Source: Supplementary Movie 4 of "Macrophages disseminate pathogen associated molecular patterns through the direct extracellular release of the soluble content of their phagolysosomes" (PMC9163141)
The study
The authors use live imaging of mouse bone marrow-derived macrophages that have engulfed reporter particles to study what happens to the contents of phagolysosomes, the acidic digestive compartments formed after phagocytosis.

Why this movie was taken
It tests the relation between the phagolysosome lumen and the outside medium. The cells have taken up 3.0 µm beads carrying the enzyme β-glucosidase and the reference dye AF647SE. The medium contains resorufin glucopyranoside, a substrate that does not cross membranes and becomes fluorescent when β-glucosidase cuts it; in this type of assay it is added about 60 min after phagocytosis. Three panels, left to right: brightfield; AF647SE (magenta, the beads); resorufin (yellow, cut substrate). White arrows are annotations added by the authors. A clock at top right runs from about 00:03 to 01:39; the unit is not printed, probably hours:minutes as in a companion movie. No scale bar is visible; the beads can serve as a size guide.

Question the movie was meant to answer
Does resorufin signal appear at beads inside the cells, and if so where, when and for how long?

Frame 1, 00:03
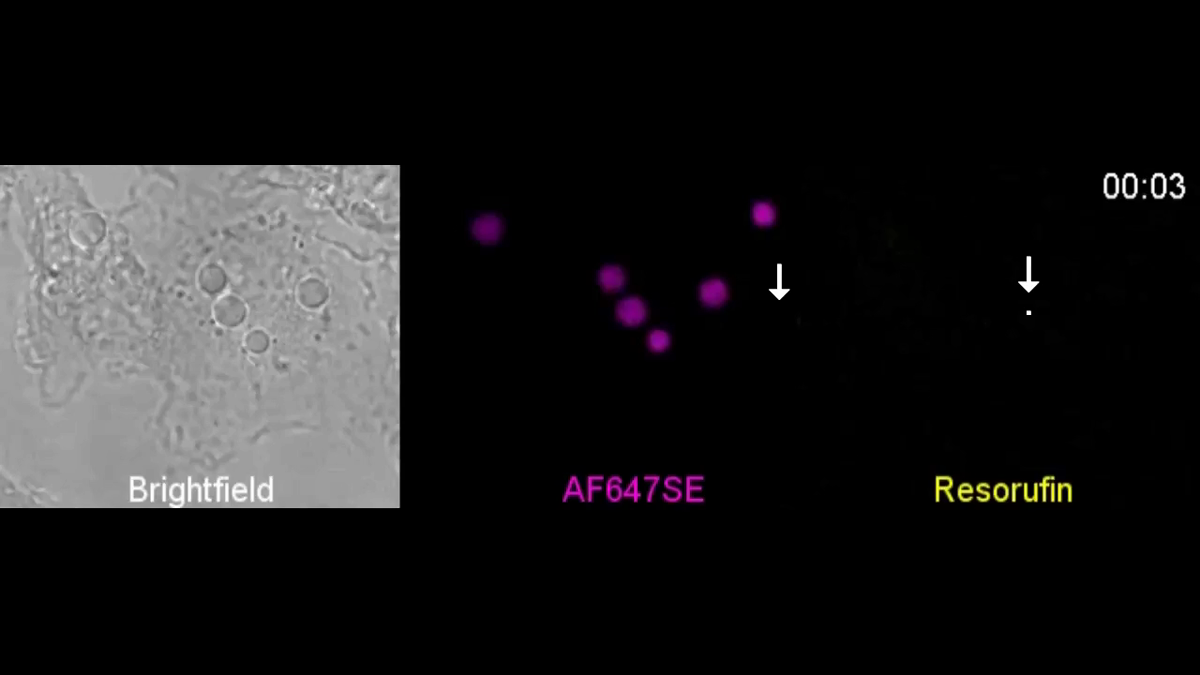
These macrophages have engulfed beads into phagosomes, which normally fuse with lysosomes to become acidic, protease-rich digestive compartments. Each bead carries β-glucosidase, so the enzyme should be sealed away from substrate in the medium. Because resorufin glucopyranoside cannot cross membranes, resorufin at an internalised bead would mean that substrate had reached the lumen. It could arrive through a transient opening of the phagolysosome to the outside, or in endocytosed fluid delivered by vesicle fusion. Where and how abruptly the signal appears may help separate these routes.

For now the compartments look closed to the medium. AF647SE marks six beads, several of them lying within the granular cytoplasm of a spread macrophage with ruffled edges, yet no bead-sized resorufin signal accompanies them. The arrow in the resorufin panel points to a tiny dot at the position of a bead in the central cluster. That dot is far smaller than the bead and white like the arrow, so I cannot count it as product; it may be part of the annotation.

A dark bead is not proof of a perfect seal. Resorufin fluoresces less in acid, proteases may have damaged the enzyme, and product can leak away. Brightfield alone also cannot prove that every bead is fully enclosed.

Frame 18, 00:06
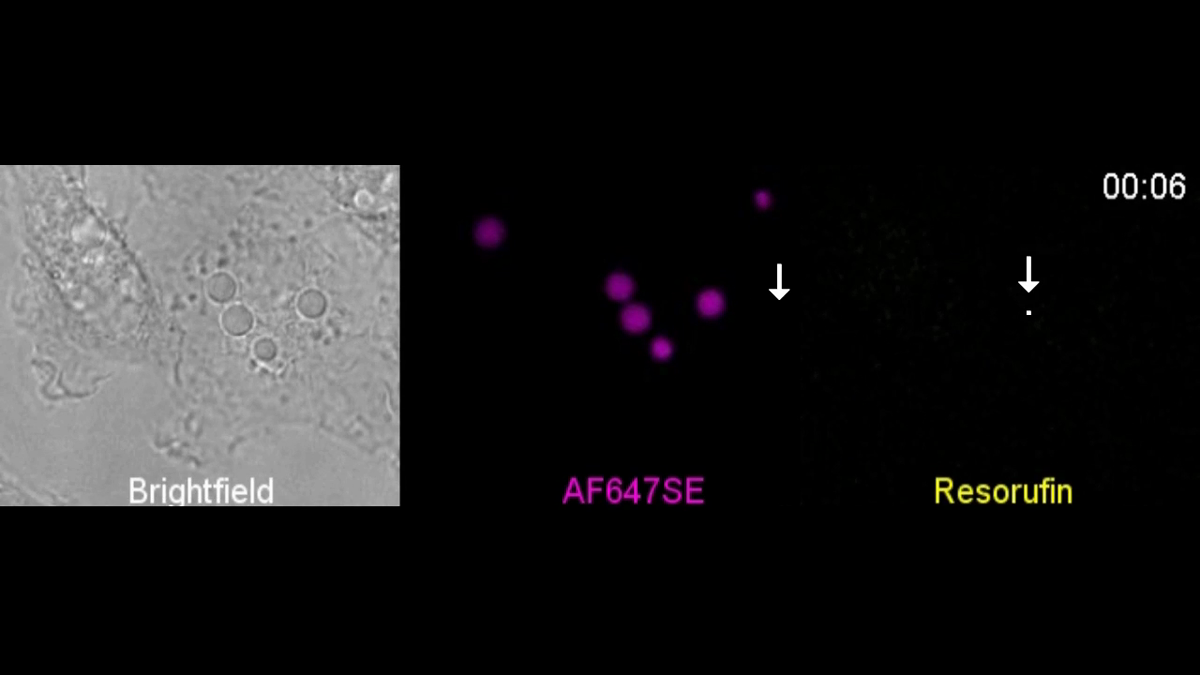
The phagolysosomes still show no detectable entry of substrate: AF647SE marks all six beads, but none has a bead-sized resorufin signal. The tiny dot under the resorufin arrow stayed put while the central beads moved, which strengthens the view that it is annotation rather than product. A very faint speckle lies over the left-hand macrophage, slightly above the cell-free background, but it is diffuse and not bead-shaped, so it is not evidence of cleavage at a bead.

The cells themselves are active. The left macrophage has redrawn its outline, pulling in its ruffled margin and forming a sharper border against its neighbour, probably through actin remodelling. The central beads all shifted toward the cell's lower margin by roughly a quarter to half a bead diameter, mostly as cytoplasm or the whole cell would carry them, but unequally: the pair's upper bead moved most and closed part of the gap to its partner. The uppermost bead of the field moved the opposite way, so stage drift alone cannot explain the motion. Its smaller, dimmer AF647SE signal most likely means it left the focal plane, not that it lost dye. Ordinary cell movement has so far not come with visible lumen access.

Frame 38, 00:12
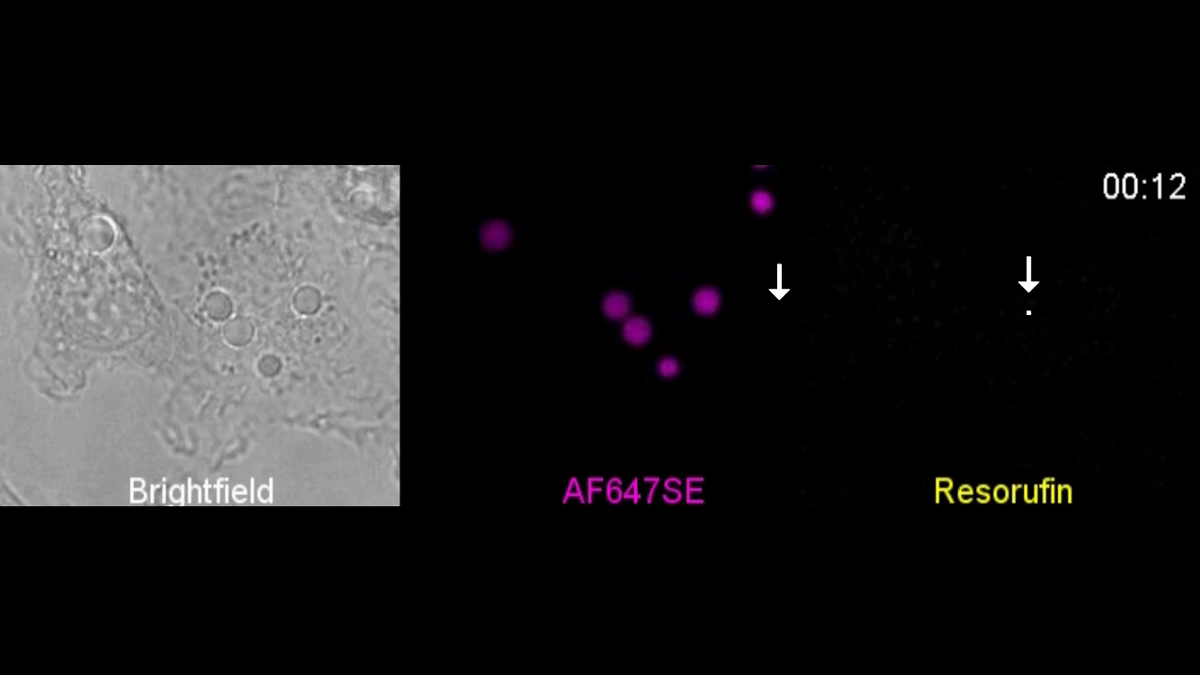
The phagolysosomes are now moving independently within the macrophage, still without detectable substrate entry. The touching pair shifted about half a bead diameter toward the cell's lower margin, and the small neighbouring bead pulled about a quarter of a diameter further from them, while the right-hand bead barely moved. Whole-cell drift would not separate them this way, so local transport on microtubules or cytoplasmic flow is probably involved. The dark vesicles around the beads also rearranged, and the cell's lower edge became ruffled. The left macrophage broadened at its lower end, consistent with actin-driven spreading.

The upper bead regained its AF647SE brightness, supporting the earlier view that it had only left focus. A seventh bead is just entering at the top edge.

No bead has a resorufin signal. The faint speckle over the left macrophage persists, but it is not bead-shaped; autofluorescence is a plausible source. Neither phagosome movement nor edge ruffling has yet coincided with visible lumen access.

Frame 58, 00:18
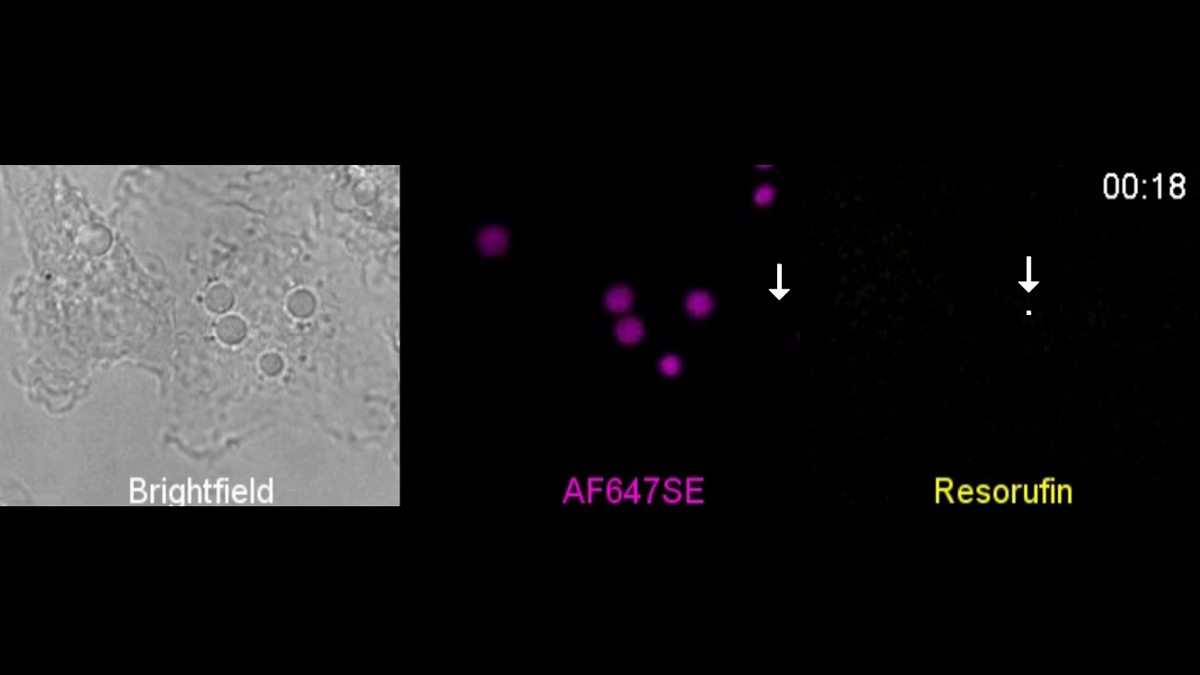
The phagolysosomes keep moving without showing any lumen access. The central pair and the small bead moved about a third to half a bead diameter toward the cell's upper side by 00:15, then came most of the way back by 00:18, while the right-hand bead mostly drifted slightly inward. Reversals that not every bead shares suggest local tugging, perhaps by opposing dynein and kinesin motors on microtubules, or reversing cytoplasmic flow. The pair also pivoted by roughly 20 degrees at nearly constant spacing, so its compartments may be tethered or closely packed, though the frames cannot show which.

Both macrophages continue to remodel their edges. The central cell's lower folds flattened into a broad, thin lamella, probably through actin-driven spreading, while the left cell's straight border with it became irregular.

Still no bead has a resorufin signal. Reversing transport and lamellar spreading join the activities that have not coincided with detectable substrate cleavage.

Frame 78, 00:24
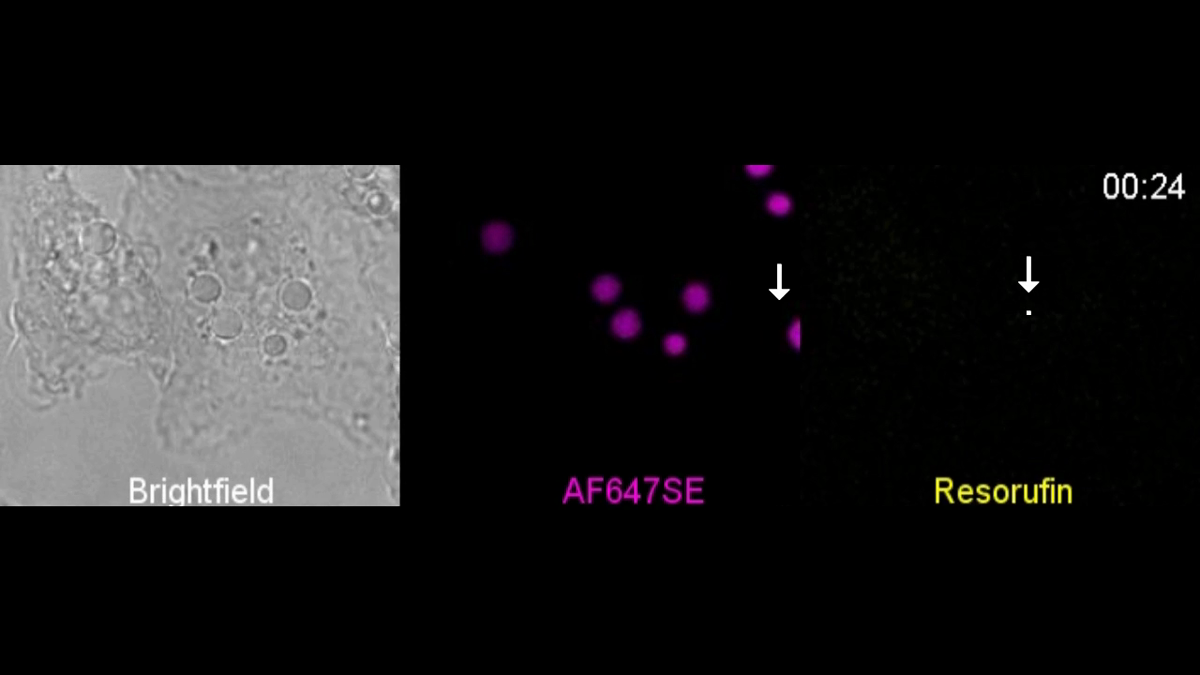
The phagolysosomes are being repositioned individually, and the central pair has drawn apart again, to about 1.4 bead diameters between centres. That is close to its spacing at the start, so the two compartments alternately approach and part, which weakens my earlier idea of a firm, lasting tether. By 00:21 the upper bead had moved about half a bead diameter away while its partner barely moved, and the gap remained at 00:24. Close packing fits better, though a loose link is possible. The small bead travelled about three-quarters of a diameter, roughly 2 µm, toward the cell's upper side: first nearer the pair by 00:21, then away from it and toward the right-hand bead by 00:24. Motor transport or cytoplasmic flow could do this; sampling this sparse hides any short, fast runs.

The left macrophage contracted by 00:21, withdrawing its lower ruffled lobe, then re-spread with a ragged margin by 00:24. This retract-and-extend cycle probably reflects actomyosin contraction followed by actin-driven protrusion. The central cell's lower edge folded and then flattened again.

An eighth bead has entered at the right edge; its host cell is unclear. No bead has resorufin signal, so separation of neighbouring compartments has not coincided with detectable substrate entry either.

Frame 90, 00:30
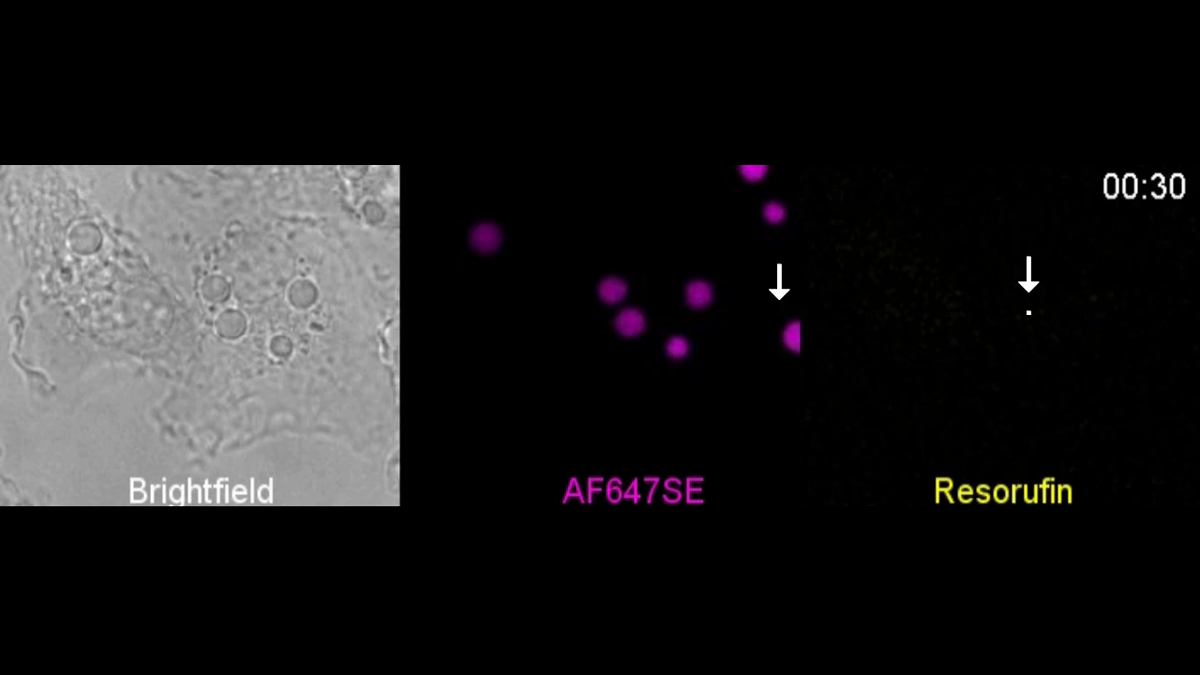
The left macrophage pulls in its broad lower lobe, the main event of this interval. The lobe is still ruffled and spread at 00:27, but by 00:30 the granular cytoplasm has condensed into a compact diagonal band beside its neighbour, leaving a thin, curled strand where the outer margin had been. The strand resembles a retraction fibre or a collapsed lamellar edge still stuck to the substrate. Actomyosin contraction combined with release of adhesions probably drives this, a further turn of the retract-and-extend cycle. The cell's bead moved about a third of a diameter away from the neighbour.

In the central macrophage, the phagolysosomes shifted slightly toward the left cell by 00:27, then moved back past their starting places by up to a quarter of a diameter by 00:30. A small stage shift could contribute to the first step, which every bead in the field shared, but not to the return, because the left cell's bead moved the opposite way. Carriage by the central cell's own cytoplasm or body fits the return better than independent motor runs. The separated pair drew slightly closer, so their gap varies.

No bead shows resorufin signal, so even this strong contraction has not coincided with detectable substrate entry into the phagolysosome it carries.

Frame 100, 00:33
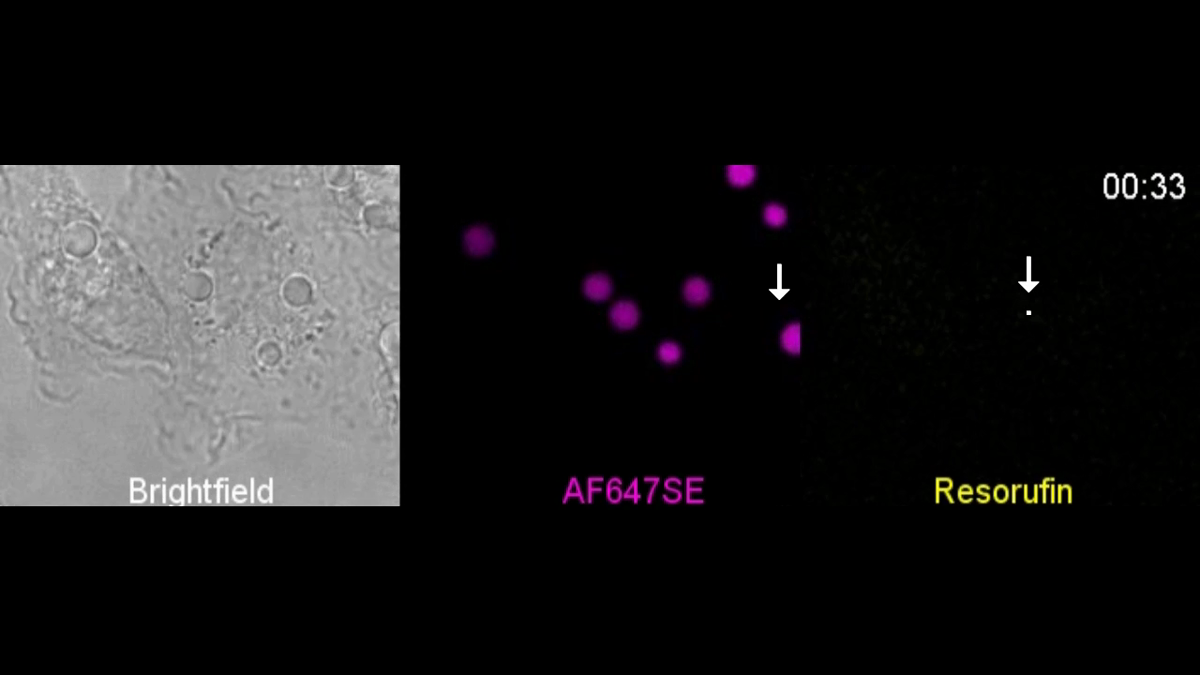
The left macrophage re-spreads after its contraction. Its granular cytoplasm has broadened from the compact band, and a ragged, thin margin now lies where the curled strand had been. This supports the retract-and-extend cycle and suggests that the strand was collapsed lamella, which actin-driven protrusion could reoccupy. The central macrophage's broad lower lamella has meanwhile become narrower and more folded, probably by partial retraction.

Its phagolysosomes again move individually. The upper bead of the separated pair travelled about half a diameter toward the left cell and its partner about a third; the small bead moved about a third too, but obliquely, toward the left cell and the lower margin, while the right-hand bead barely moved. The pair pivoted by roughly 15 degrees at nearly constant spacing, so a loose link remains possible. The lower bead of the pair lost its brightfield outline but kept its AF647SE signal, so it is still there, probably at a different focus.

No bead has resorufin signal, so re-spreading has not coincided with detectable substrate entry.

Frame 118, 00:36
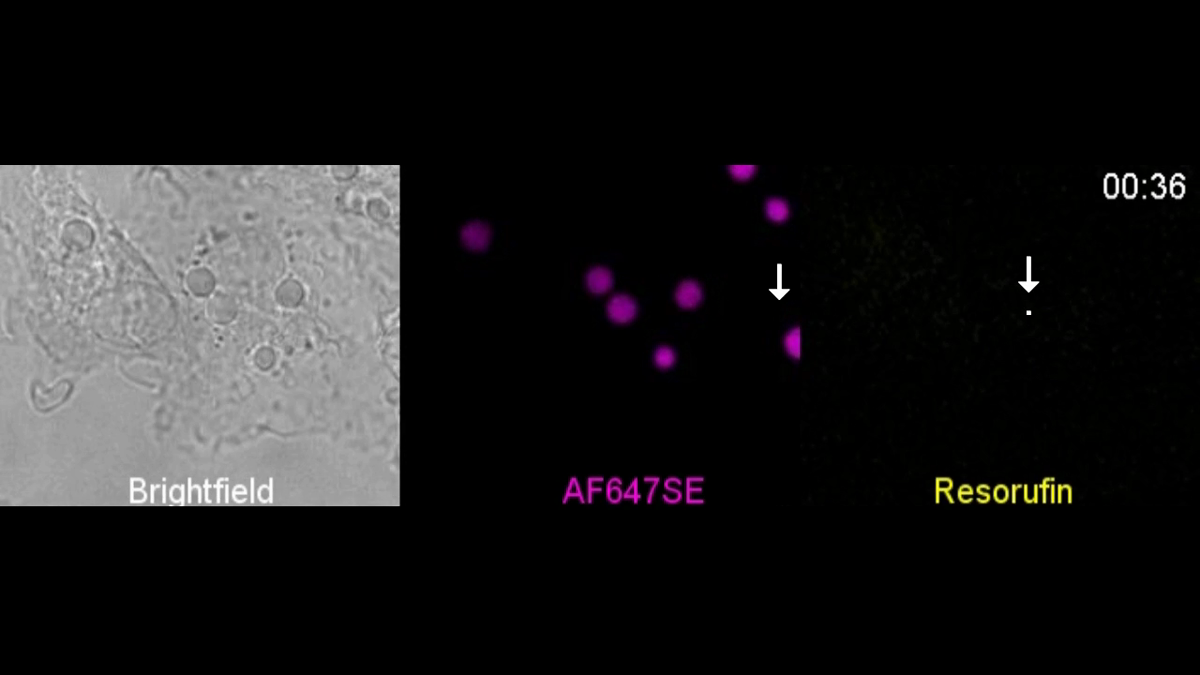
The two macrophages swap phases: the left cell retracts again while the central one re-spreads. The left cell's ragged lower margin has withdrawn, leaving a curled, loop-like fold at the former edge, probably collapsed membrane still stuck to the substrate. A smooth oval now stands out in its lower part; it could be the nucleus, exposed as the granular cytoplasm shifts, or a folded ruffle. The central cell's narrow, folded margin has opened into a broad, scalloped lamella, consistent with renewed actin-driven protrusion, so the narrowing at 00:33 was reversible.

Inside the central cell, the separated pair moved about a quarter of a bead diameter toward the upper side, while the right-hand bead moved inward by a similar distance and the small bead moved toward the lower margin. These differing directions again point to local transport or flow. The pair's lower bead has regained a pale brightfield outline, supporting a focus change earlier.

No bead has resorufin signal, so substrate entry remains undetected.

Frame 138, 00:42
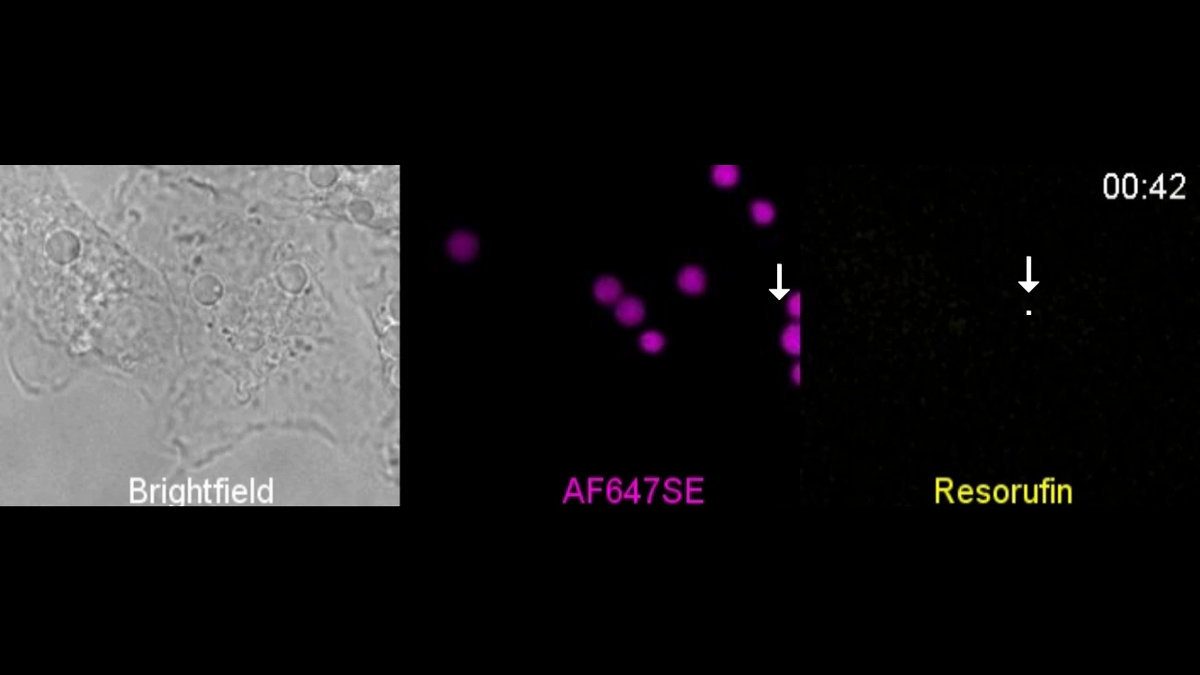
The central macrophage gathers its phagolysosomes. The small bead travelled about two-thirds of a bead diameter, roughly 2 µm, toward the separated pair, and the pair itself closed until its beads nearly touched, leaving the three almost in a row. The right-hand bead instead moved about half a diameter toward the cell's upper side. These differing paths fit motor transport or cytoplasmic flow, and the pair's parting and rejoining leaves open either a flexible link or chance packing.

Both macrophages formed ruffled folds by 00:39, which flattened into thin lamellae by 00:42. The left cell's margin became a smooth, rounded lobe, while the central cell's edge became concave arcs running between points, probably adhesions that pin it under tension.

The pair's lower bead now lies at the spot marked in the resorufin panel, yet neither it nor any other bead, including more entering at the right edge, shows bead-sized signal. The diffuse resorufin-channel signal over the left macrophage, however, has about doubled since 00:06 relative to the cell-free area, where the signal is also rising. A slow build-up is not what fixed autofluorescence would give. The cell may be accumulating substrate cut elsewhere, for instance by its own glucosidases acting on endocytosed substrate, but such weak signal is close to the detection floor and says nothing about bead lumens.

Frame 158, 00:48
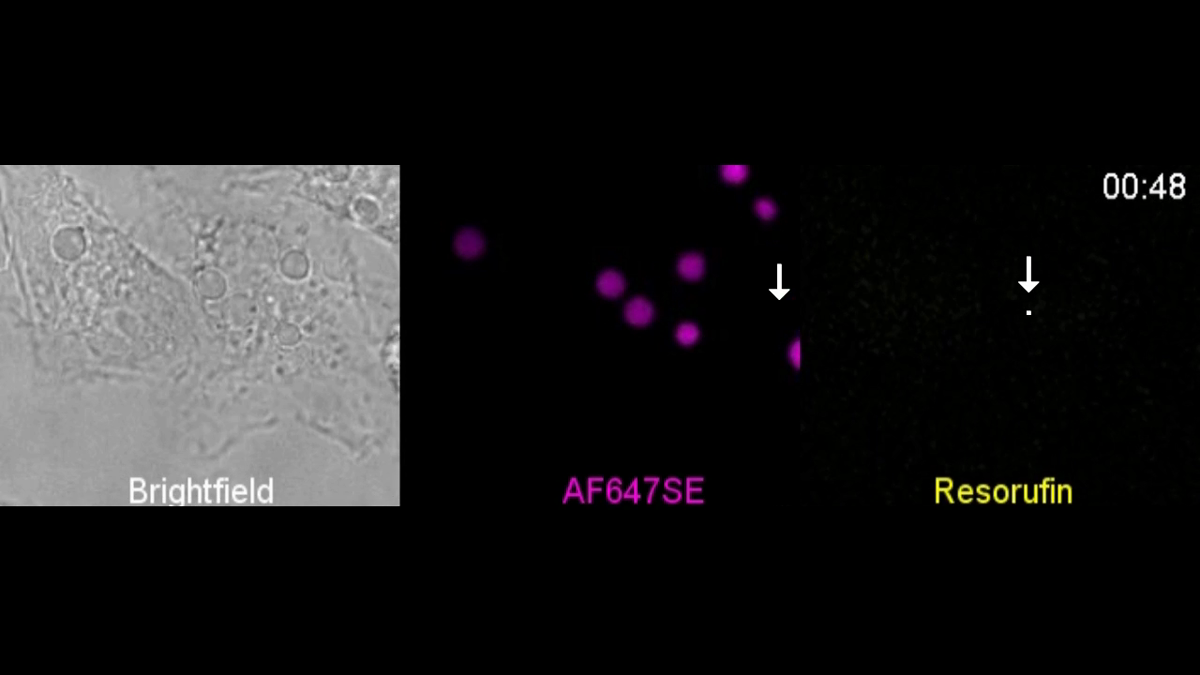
The central macrophage disperses the phagolysosomes it had just gathered, so the near-row at 00:42 was a passing arrangement. The small bead reversed course and travelled about 1.2 bead diameters, roughly 3.5 µm, away from the pair and toward the right-hand bead, which itself moved about half a diameter toward the cell's upper side. The pair stayed close at 00:45 while pivoting by roughly 15 degrees, then swung back and reopened a gap by 00:48. Such repeated reversals favour back-and-forth microtubule transport or cytoplasmic flow, with chance packing now likelier than a firm link.

Both macrophages again threw their lower margins into ruffled folds by 00:45, then flattened them into thin lamellae by 00:48, repeating the previous interval's fold-and-flatten sequence. This probably reflects continuing cycles of actin-driven protrusion and retraction. Most of the beads at the right edge left the view, perhaps as their host cell withdrew.

No bead shows resorufin signal, so even this larger displacement has not coincided with detectable substrate entry.

